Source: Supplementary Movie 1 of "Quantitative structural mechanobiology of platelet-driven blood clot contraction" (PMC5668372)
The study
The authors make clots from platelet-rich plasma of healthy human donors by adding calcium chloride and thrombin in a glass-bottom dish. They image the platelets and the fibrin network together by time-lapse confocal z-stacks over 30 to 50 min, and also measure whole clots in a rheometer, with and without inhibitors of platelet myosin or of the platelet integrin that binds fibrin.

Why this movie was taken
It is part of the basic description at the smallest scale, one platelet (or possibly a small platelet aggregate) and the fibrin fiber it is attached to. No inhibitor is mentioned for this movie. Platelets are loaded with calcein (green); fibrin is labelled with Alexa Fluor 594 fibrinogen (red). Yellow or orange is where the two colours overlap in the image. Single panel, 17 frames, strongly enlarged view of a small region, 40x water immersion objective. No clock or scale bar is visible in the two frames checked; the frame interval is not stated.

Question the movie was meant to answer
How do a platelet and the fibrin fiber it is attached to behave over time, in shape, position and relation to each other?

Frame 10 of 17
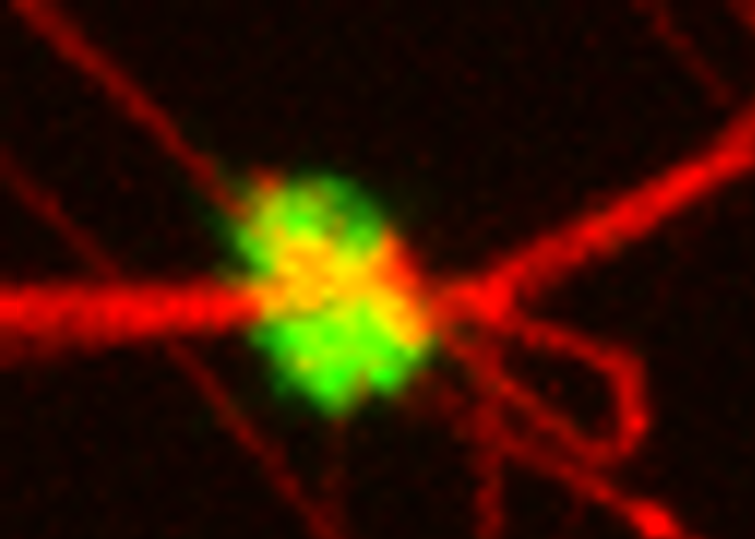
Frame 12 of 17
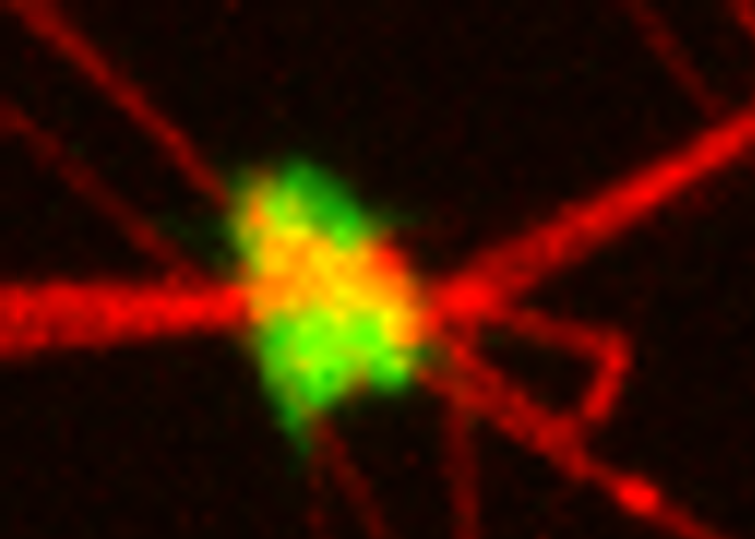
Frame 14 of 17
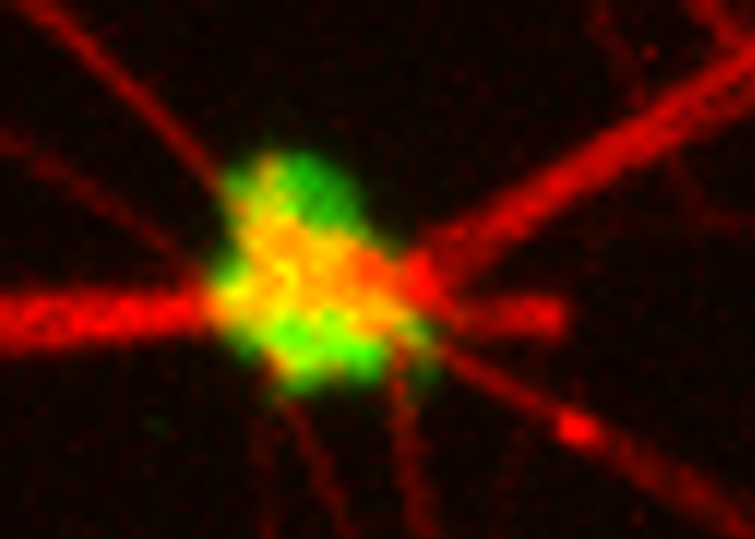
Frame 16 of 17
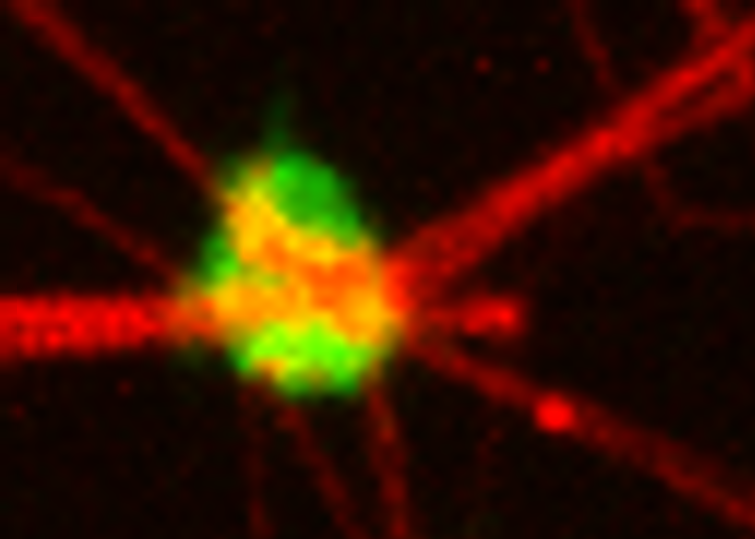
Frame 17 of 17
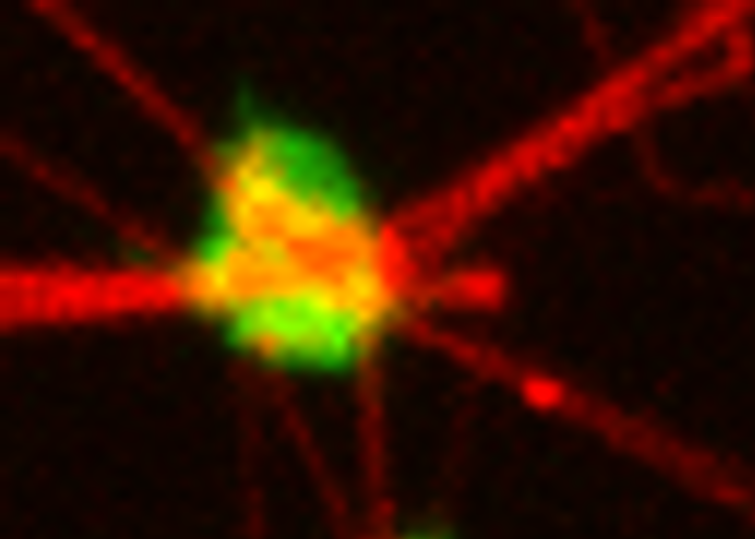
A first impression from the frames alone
The unloaded stub keeps shortening toward the cell while the anchored neighbour hardly gains. Seen: the exposed stub gets somewhat shorter from frame 14 to 17, while the bright spot on the adjacent branch moves mostly along with the cell. Inference: the stub has no visible distal anchor, so it should offer little resistance, whereas the spot's branch continues out of view and is probably loaded. The pair acts as a natural internal control. It suggests the platelet is still reeling at the end of the movie but is stalled on loaded fibers. Elastic or adhesive shrinkage of the stub, or cell margin advancing over it, are alternatives.

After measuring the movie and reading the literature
Fibrin spur shortens more than its neighbour
In one platelet, over the last three frame steps, a short fibrin spur left over from a loop shortened while a marked fibre beside it came in half as far or not at all, depending on the reference used; the load on either fibre and the reason for the difference are untested.

The test that matters cannot be run: fibre tension, depth, cut fibres and myosin inhibition at this scale are all absent, and the case is one spur and one neighbour on one platelet over three frame steps.

Late in the movie a short fibrin spur projects beside the platelet, next to a longer branch with a bright spot. The first reader proposed that the unloaded spur is still reeled in while the loaded branch is stalled.

The spur does shorten. Its tip comes 45 px nearer the platelet centroid and its exposed length falls from 145 to 120 px, with tip uncertainty about 1 px. How much the neighbour gains depends on the reference. Against the cell margin the spot gains nothing, 166 to 170 px, as the reader said. Against the centroid it gains 22 px, and in the registered cell frame 22 px against the spur's 44. In the first step the two move equally, and the straight distance between them shows no net trend.

The pair is a poor internal control. Up to frame 13 the spur is part of a loop running from the branch point back toward the cell, whose contour falls from about 640 to 456 px, and it becomes a spur abruptly at frame 14. Its signal per cross-section is 1.7 to 2 times that of the loop's upper arm, but the loop's outer limb was already that bright. Folding is therefore plausible, not proven. Nor was the neighbour stalled shortly before: the spot came about 90 px closer in frames 10 to 14. In Movie 2, the one anchored fibre with a bead kept coming in, margin distance 385 to 280 px.

The likeliest account, about even odds, is that the loop's remnant is compacted against the platelet in ordinary contraction while the tethered network follows more slowly. Tilt is a serious rival: signal per cross-section rises 14% as length falls 17%. Recoil and hub growth are less likely. Cause and load are untested.

The paper shows this cell up to the loop stage in Fig. 1a and describes kinking, crumpling and incorporation. I found no slack-versus-anchored comparison in the text, supplement or most of the review file. The nearest later paper opened, PMC10449797, already makes pulling depend on fibrin stiffness. What remains new is a single measured spur. None of three other movies opened shows another.

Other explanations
Probabilities, together with the 50% above, are for the main cause.
1. Tilt or curling out of the image plane, about 20%. For: cross-section rises 14% in frames 14-17 while length falls 17%, exposed red sum falls only 9%, as foreshortening would give; slices are 0.8 um apart. Against: the same rise fits real compaction; display type is not stated, so signal conservation is a weak test.
2. Passive recoil after the loop's lower arm let go at 13-14, about 10%. For: abrupt change of shape and spot position at that step. Against: the largest tip motion is at 15-16, whereas recoil should be fast (inference).
3. Margin or hub growing over the spur, about 10%. For: tip-to-hub fall includes about 11 px of hub motion. Against: the margin recedes toward the centroid on that row, and the tip moves in the registered cell frame.
4. Load-dependent stall, about 10%. See above.
5. Drift or tracking noise: rejected.

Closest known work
Nearest: PMC5668372 (opened, the source): same cell, hand-over-hand pulling, kinks, crumpling and incorporation of fibrin. Left as new: only the spur stage (frames 14-17) and its measured difference from one neighbour.
PMC10449797 (opened, passages): model in which filopodial force depends on fibrin stiffness, filopodia are left free at a terminal node, and stiffening explains the plateau. Same idea of load-limited contraction; differs in being a model with clot-scale data, not two fibres on one cell.
PMC7998474 (opened, passages): asymmetric forces and fibre curvature near platelets; clot scale.
PMC11244807, PMC10131159 (not opened, search result): buckling of fibres around contractile cells.

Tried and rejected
Drift: removed by registration; difference remains. Duplicate frames, bleaching, saturation: not a cause. Calcein threshold: exposed length falls at four thresholds. Straight tip-to-spot distance: 112, 101, 103, 111 px, no net trend, because the fibres diverge; it does not support the difference. Far kink as fixed reference: it also moves in. Doubled cross-section as proof of folding: withdrawn after local background and the limb control. Depth, tension and physical rates: not testable; frame interval unstated and figure times do not fit evenly spaced frames (inference).

